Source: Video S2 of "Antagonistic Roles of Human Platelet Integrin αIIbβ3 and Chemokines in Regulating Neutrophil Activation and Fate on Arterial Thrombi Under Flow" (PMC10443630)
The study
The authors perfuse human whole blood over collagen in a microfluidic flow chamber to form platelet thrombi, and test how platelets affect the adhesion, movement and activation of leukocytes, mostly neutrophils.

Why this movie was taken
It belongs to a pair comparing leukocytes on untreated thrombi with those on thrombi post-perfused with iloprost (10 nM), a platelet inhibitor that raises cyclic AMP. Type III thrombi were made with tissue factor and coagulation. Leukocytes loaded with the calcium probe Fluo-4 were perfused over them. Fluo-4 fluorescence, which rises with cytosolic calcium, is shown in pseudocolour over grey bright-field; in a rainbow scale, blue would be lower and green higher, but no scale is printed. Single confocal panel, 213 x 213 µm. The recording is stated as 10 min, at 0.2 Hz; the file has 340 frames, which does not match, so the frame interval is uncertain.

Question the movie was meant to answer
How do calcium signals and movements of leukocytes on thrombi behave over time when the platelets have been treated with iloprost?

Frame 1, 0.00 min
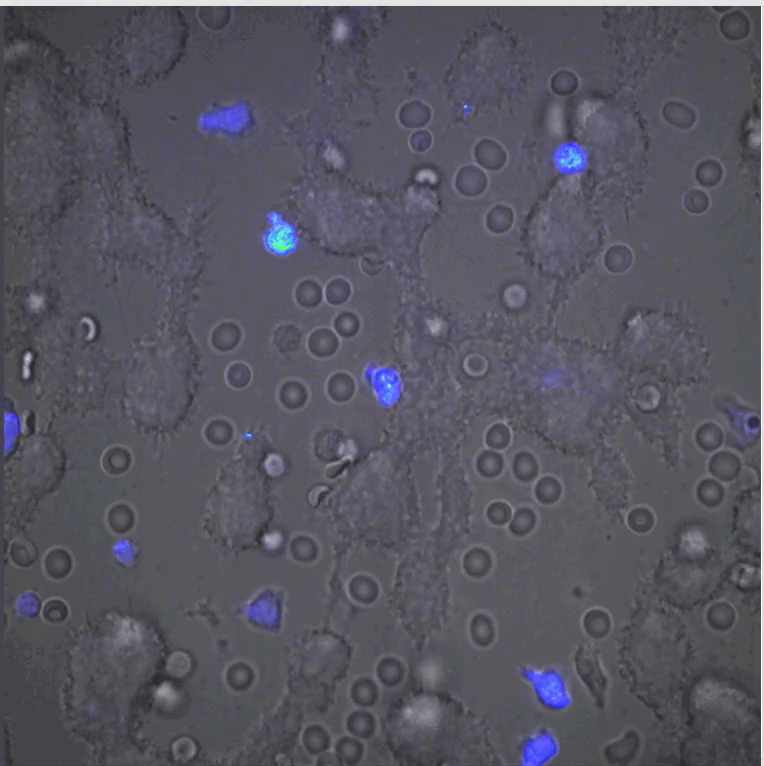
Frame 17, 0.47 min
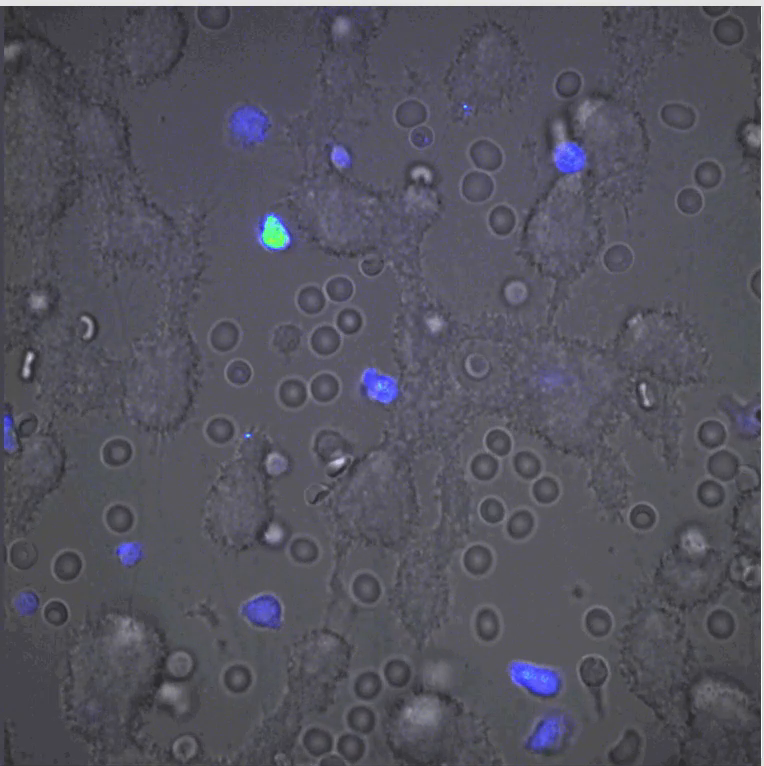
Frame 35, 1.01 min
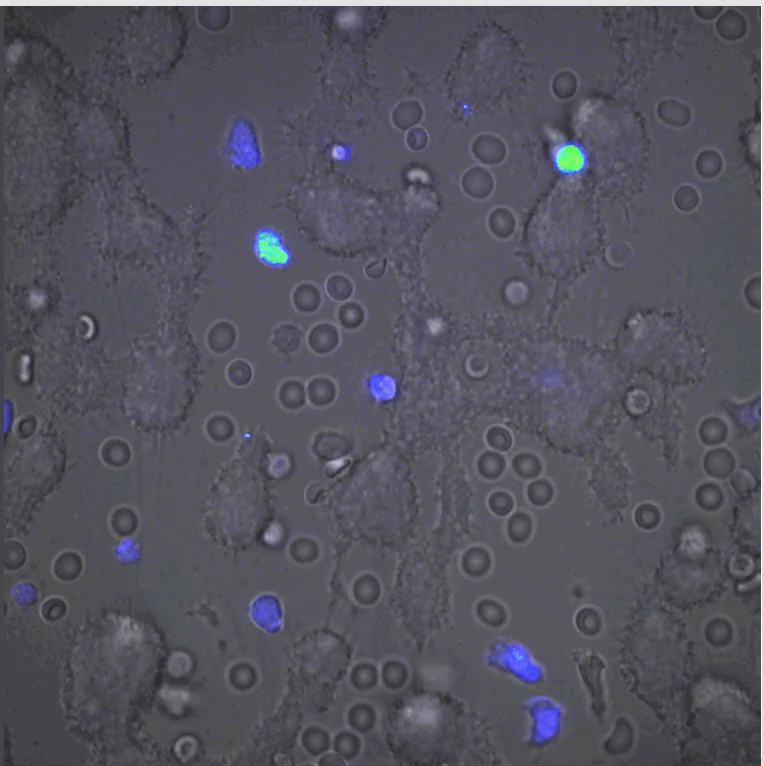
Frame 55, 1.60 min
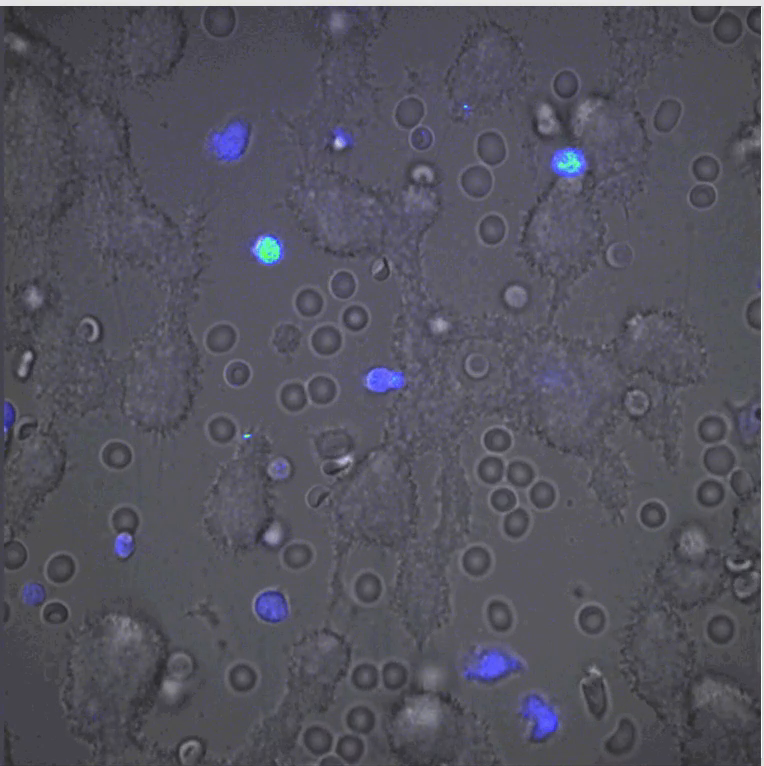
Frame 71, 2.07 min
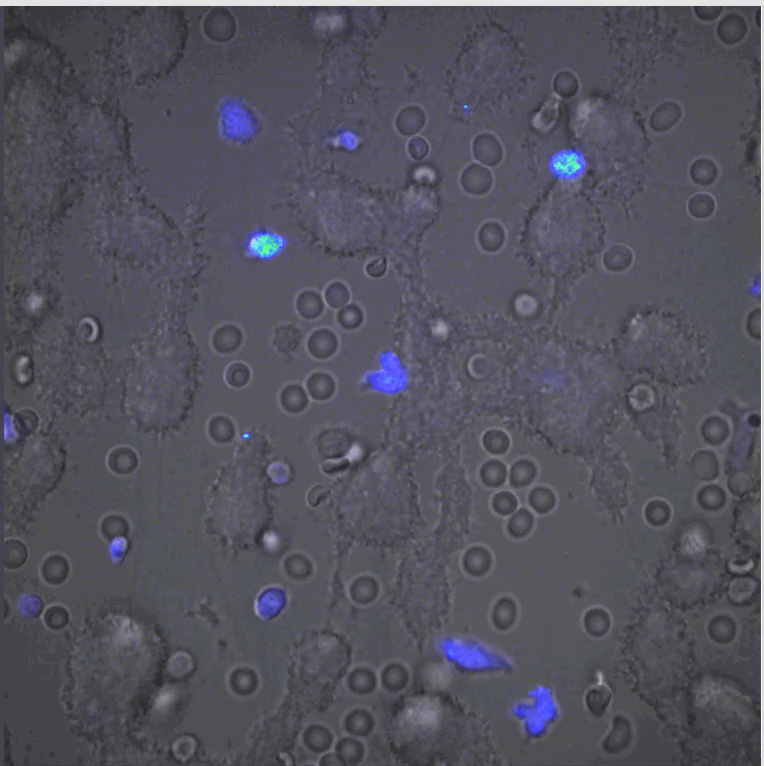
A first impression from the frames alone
One nearly immobile leukocyte switches between spikes, a plateau and silence, and its spikes come closer together early than late. Seen: this cell stays within about 2 µm and fires eight full Fluo-4 spikes. The first three peak within about 1.1 min (0.9, 1.5, 2.0 min). Later ones are mostly 0.7-1.8 min apart (3.4, 4.8, 5.6, 7.4, 8.8 min), with a plateau near 5.9-6.4 min, a quiet phase, and a weak last spike at 9.6 min. The highest displayed peaks (near 3.4 and 5.6 min) are mid-recording, so amplitude does not simply run down. Free cells beside it stay low. Inference: a cell confined on two sides by platelets may get a continuous input (P-selectin/PSGL-1, chemokine or mechanical) read out by an IP3-receptor/SERCA oscillator that changes mode. The slowing could be receptor desensitisation or changing store content. Neutrophil calcium oscillation is known; mode switching in one wedged cell on a thrombus is the unusual part, but it is one cell.

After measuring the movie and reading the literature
Published control cell spikes calcium; no proven slowing
A white blood cell sitting where two platelet clots meet does fire irregular calcium spikes for ten minutes, but it is the paper's own untreated example cell, most of whose trace is already printed, and nine spikes in one cell are too few to show that it changes rhythm.

What would be needed to show a change of calcium mode, many wedged and free cells and a receptor or store perturbation, cannot be run here. The material holds one wedged cell, nine spikes and eight intervals.

The spiking itself is real. A round leukocyte lodged where two platelet thrombi meet stays within about 3 µm and fires eight full Fluo-4 spikes and one weak one between 0.89 and 9.59 min, with a raised phase near 5.9-6.4 min. The thrombus beside it is still and the spikes follow focus and brightness only weakly. The file is 170 images, each written twice, so a spike spans only two to four images.

The slowing is not established. In its favour, the first two intervals are the shortest (permutation p = 0.035, chosen after looking), and a random train with a recovery time starts with so tight a triplet in only 3.6% of simulations. Against it, intervals show no trend with order (p = 0.29), short ones return at 0.77 and 0.83 min, and a triplet this tight falls somewhere in 21% of simulations. A train with no recovery time does fit badly (1.1%), which says only that spikes are spaced, as calcium spikes in other cells are.

Nor is confinement shown to be the cause. A free cell nearby is flat, as the first reader said, but another cell at the edge of a single thrombus is raised for more of the time than the wedged one. Contact with one thrombus may be enough. An unlabelled refractile body touches the wedged cell or is just leaving it at 2 of 9 spikes and is apart at 7 of 9, so it is not required.

The paper settles the identity. Supplement page 17 shows this field as the control video and the other calcium movie as iloprost. The movie is S1, not S2, and the spikes are not activity surviving platelet inhibition. Fig 3A shows this field as 'Control', and its 'Score 4' trace is this cell: 9 of 9 printed peaks match after one time scaling, to within 0.024 min. The print stops at about 6.3 min; the end of the raised phase, the quiet phase and three last spikes are only in the movie. The authors report about half of control cells as score 4, although only 3 of 13 tracks here had repeated peaks by my cruder rule. They link the calcium score to platelet chemokines and integrin; this movie tests neither.

Nearest known work is the source paper itself. What remains is 3.7 unplotted minutes of one cell. The useful product is the corrected label and clock.

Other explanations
1. True mode switching or desensitisation. Tests needed: many wedged and free cells, and receptor, store or Orai perturbation; neither can be run on this material. For: two shortest intervals first, one raised phase. Against: no trend (p = 0.29), 0.77 and 0.83 min intervals later, and an any-position triplet in 21% of dead-time random trains. 0.07.
2. Confinement by two thrombi causes the spiking. For: an almost immobile, strongly spiking cell; the nearest thrombus-free cell is flat. Against: 1 wedged cell only; a cell at the edge of a single thrombus is raised more of the time. Confinement cannot be separated from plain thrombus contact. 0.05-0.1.
3. Touch by an unlabelled refractile body drives the early cluster. Tested by viewing all 9 spikes: it touches or is just withdrawing at 2 of 9 (0.89, 1.48 min) and is apart at 7 of 9 (2.01 min; the six later ones). So it is not needed for spiking; it may have contributed to the first two. 0.05.
4. Artefact (focus, drift, doubled frames, bleaching). Against: checks. 0.02 or less. Doubling affects only the clock.

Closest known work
PMC10443630 (opened): nearest; same cell, same trace. Left as new: only the last 3.7 min of one cell and an unproven reading of its timing.
PMC2917103 (opened, passages): Ca2+ spikes as random sequences with a deterministic refractory time; same kind of statistics, other cell types and simulations.
PMC12354650 (opened, passages): sporadic spontaneous Ca2+ oscillation in neutrophil-like HL60 cells, reduced without PLCgamma2; no thrombus.
PMC5291781 (opened, passages): neutrophils held on P-selectin under flow; force-dependent burst, a single peak in the passages read.
PMC11552338 (opened, passages): neutrophil crawling around thrombi; no neutrophil calcium imaging in the passages read.
PMC6481737, PMC9497066 (abstract openings only): adhesion- and tension-linked neutrophil Ca2+ responses.

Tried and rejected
Artefacts: duplicated frames, drift, focus, brightness, baseline; none makes the spikes. Early/late change: trend, permutation and random models; mixed, not robust. Contact with the refractile body: present at 2 of 9 spikes. My own earlier statement that the most active cell is off the large thrombi was wrong: it sits at a thrombus edge and touches it at times, so the argument against confinement is narrowed. Crawling speed against calcium: weak positive (rho 0.23; 1.66 against 1.27 µm/min), confounded by the larger coloured area during spikes. By-eye landmark fit of Fig 3A to the frame: rms 7 px, rough support only.

